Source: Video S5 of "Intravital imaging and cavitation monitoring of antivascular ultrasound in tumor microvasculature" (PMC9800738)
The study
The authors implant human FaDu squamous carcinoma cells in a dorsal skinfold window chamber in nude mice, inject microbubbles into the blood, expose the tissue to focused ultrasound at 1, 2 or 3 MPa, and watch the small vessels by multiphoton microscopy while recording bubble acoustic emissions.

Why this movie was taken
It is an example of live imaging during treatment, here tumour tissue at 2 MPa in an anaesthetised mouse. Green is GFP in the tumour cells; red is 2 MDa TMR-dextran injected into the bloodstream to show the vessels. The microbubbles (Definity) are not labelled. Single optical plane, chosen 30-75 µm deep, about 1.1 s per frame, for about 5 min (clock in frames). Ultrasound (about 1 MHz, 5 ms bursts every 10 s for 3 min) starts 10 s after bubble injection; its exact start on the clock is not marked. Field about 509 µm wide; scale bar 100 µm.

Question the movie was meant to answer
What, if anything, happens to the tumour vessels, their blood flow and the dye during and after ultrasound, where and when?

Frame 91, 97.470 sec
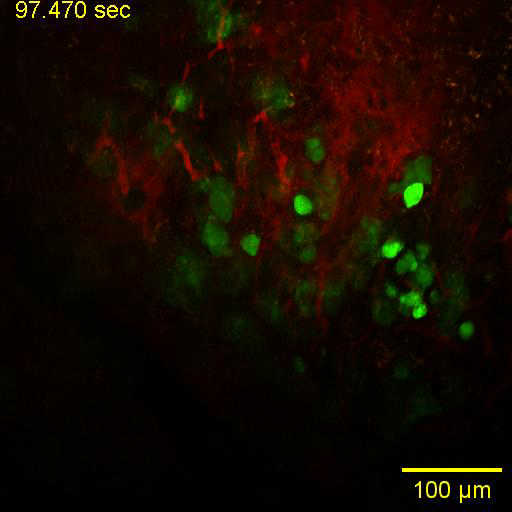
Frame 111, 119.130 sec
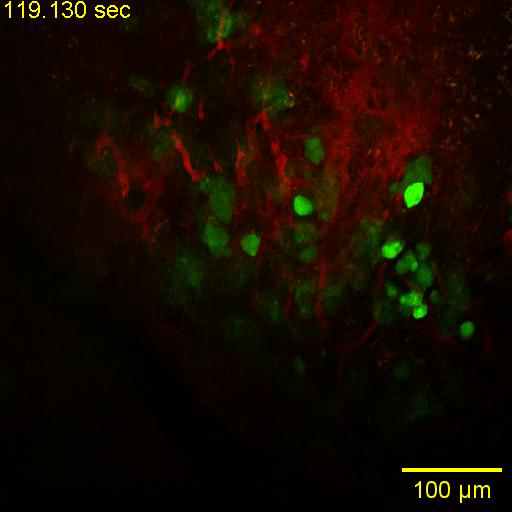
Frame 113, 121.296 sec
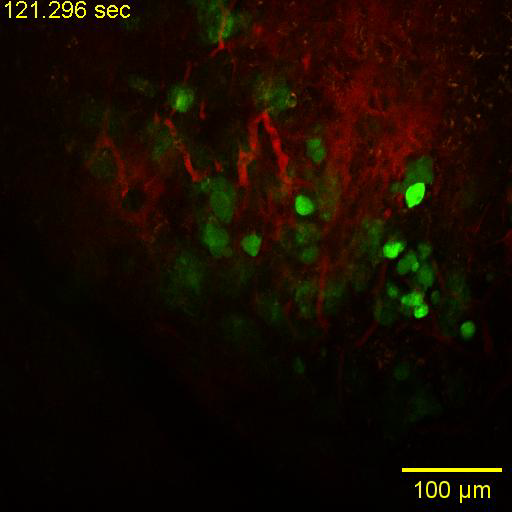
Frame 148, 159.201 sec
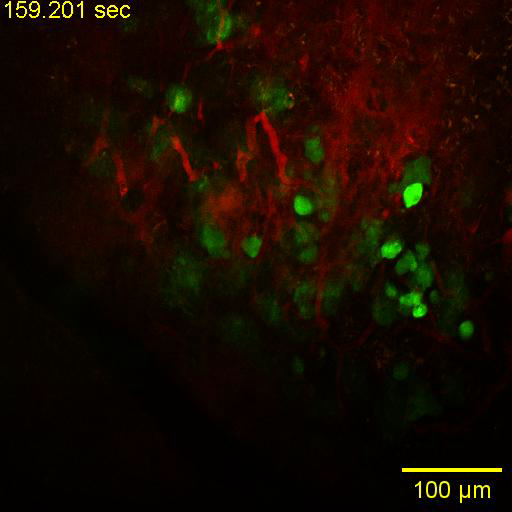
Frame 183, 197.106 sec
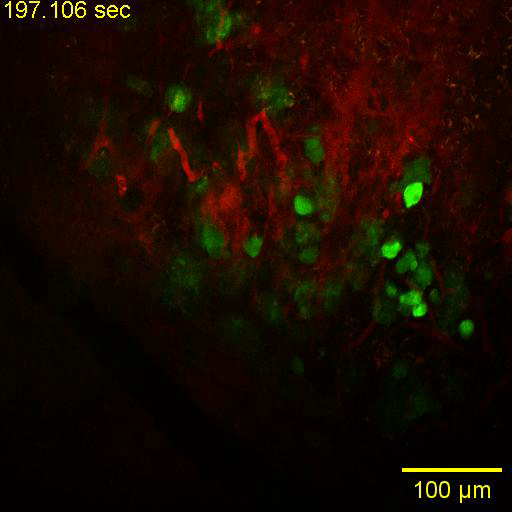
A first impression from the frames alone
A tumour cell loses its outline in the frame plasma arrives, then loses its GFP over about ten seconds. The frames show the cell intact at 136 s. Its outline blurs at 139.7 s as TMR-dextran appears, and dextran occupies its place by 145-161 s. GFP blurs first with little loss, then halves over about 10 s, while the two GFP-expressing cells below stay. Soluble cytosolic protein is known to escape a torn membrane over seconds. I infer direct mechanical permeabilisation of a tumour cell next to the rupture, which would be cell killing beyond the antivascular effect. Slow displacement out of the single plane remains a real alternative.

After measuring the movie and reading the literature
Tumour cell seems to tear beside bursting vessel
When a tumour capillary burst under ultrasound and microbubbles, one cancer cell beside it lost its outline within about a second, was overlaid or filled by blood dye, and lost most of its green protein, while its neighbours stayed sharp; this probably means that the cell tore, but being pushed out of view is not excluded.

First, what is missing. This is one cell at one of three leak sites, in a single optical plane, with no dead-cell dye. Whether the cell is intact at another depth cannot be tested here, and the total green in the plane was not conserved.

At about 140 s a small tumour vessel ruptures and a dim green cancer cell beside the leak changes within about a second. Until frame 129 it is a sharp body with a brighter nucleus-like oval. In frame 130 its edge softens, and by 131 the oval is gone. Relative edge sharpness falls from 0.20 to 0.13 while neighbours do not change. Green in the oval falls from 55 to 40 in two frames, to 26 after ten seconds and to 12 by the end; the other five cells measured show no such loss. The first reader's observation is confirmed.

Did the cell tear, or was it pushed out of the slice? Three measurements favour tearing. Green rises outside as it falls inside, and the blur widens for more than ten seconds. The 2 MDa dextran appears over 69% of the cell in the first frame while its green is nearly full; two neighbours show 1% and 0%. Nothing recovers; a different cell that dimmed at the first burst kept its texture and partly came back, as displacement would predict.

Several measurements speak the other way. Green spread mainly to the side away from the leak, a little toward it and hardly upward. The centre became emptier than the rim, so contents were swept, not simply diffusing. The best blur-and-shift fit is still poor (residual 28 against 6). Dextran later overlay 39% of the neighbour below, which stayed whole, so red over green does not prove entry. That neighbour moved under 1 µm at first and about 2 µm later, enough for a plasma pool about 12 µm in radius (arithmetic is inference). I put membrane rupture at about 70%. Death, and the agent (bubble, jet or plasma pressure), are untested.

Five other movies gave no second case, but none was a fair test.

The source paper names the leak at 140 s and catalogues vessel events only. Release of GFP by ultrasound and bubbles is known in cultured cells. The same group later hypothesised that bubbles outside vessels act directly on tumour cells. I found no published live sighting in a tumour. This is a plausible in vivo example of a known process, resting on one cell.

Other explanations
1. Intact cell pushed out of plane or flattened by the plasma pool, with plasma just above or below it (about 25%). For: cell below moves 0.75 px by f134 and about 2 px by f150, which by volume arithmetic fits a pool about 12 µm in radius (inference); red and green changes are anticorrelated inside the cell (-0.32 at f130, -0.68 at f131), which displacement also predicts; dextran later overlies part of the cell below without harm; part of the late rise on the left may be that neighbour moving left; the paper notes tissue motion at sudden disruptions. Against: it need not abolish the edge at once or let green widen for tens of seconds. A comparison cell at x 326, y 190 lost over half its signal at the first burst (10.8 s) but kept texture (correlation 0.72 recovering to 0.83) and partly brightened again; the target did neither. That cell is my presumed displacement case, not a proven one.
2. Bleaching, focus drift, channel bleed, compression (under 3%): against, checks.
3. GFP quenching or absorption by dextran (about 2%): does not predict green rising outside.

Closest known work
Nearest: PMC10945333 (opened at passages), same group: in chick membrane, bubbles leave vessels during 1-3 MPa exposure, and the authors HYPOTHESISE that perivascular bubbles can interact directly with tumour cells. No tumour cell is shown in the passages read. Left as new: one candidate cell seen live in a tumour.
PMC5437622 (opened at passages): ultrasound plus microbubbles in vitro released 19% (viable) and 67% (non-viable) of cytosolic GFP; same readout, cultured cells, from 1.5 min.
PMC10887035 (opened at passages): real-time multiphoton of tumour windows during bubble therapy; extravasation only in the passages read.
PMC5832802 (not opened; search result only): sonoporation-induced permeabilisation in HeLa cells, in vitro.
PMC9800738 (opened): source, vessel events.

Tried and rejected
Burst-step loss map for other such cells: only f8-17 (first burst, dominated by tissue movement, so torn cells there can be neither shown nor excluded) and f128-136 (this cell). Burst row within the scan: not resolvable. Simple diffusion from the centre: rejected, as sigma squared does not grow linearly and the centre ends below the rim. Exact GFP conservation: fails; the sum within 30 px falls 77.9k (f129), 76.2k (f130), 71.5k (f131), 59.6k (f140), and within 50 px 124.5k, 122.3k, 116.5k, 103.2k, neighbours included.

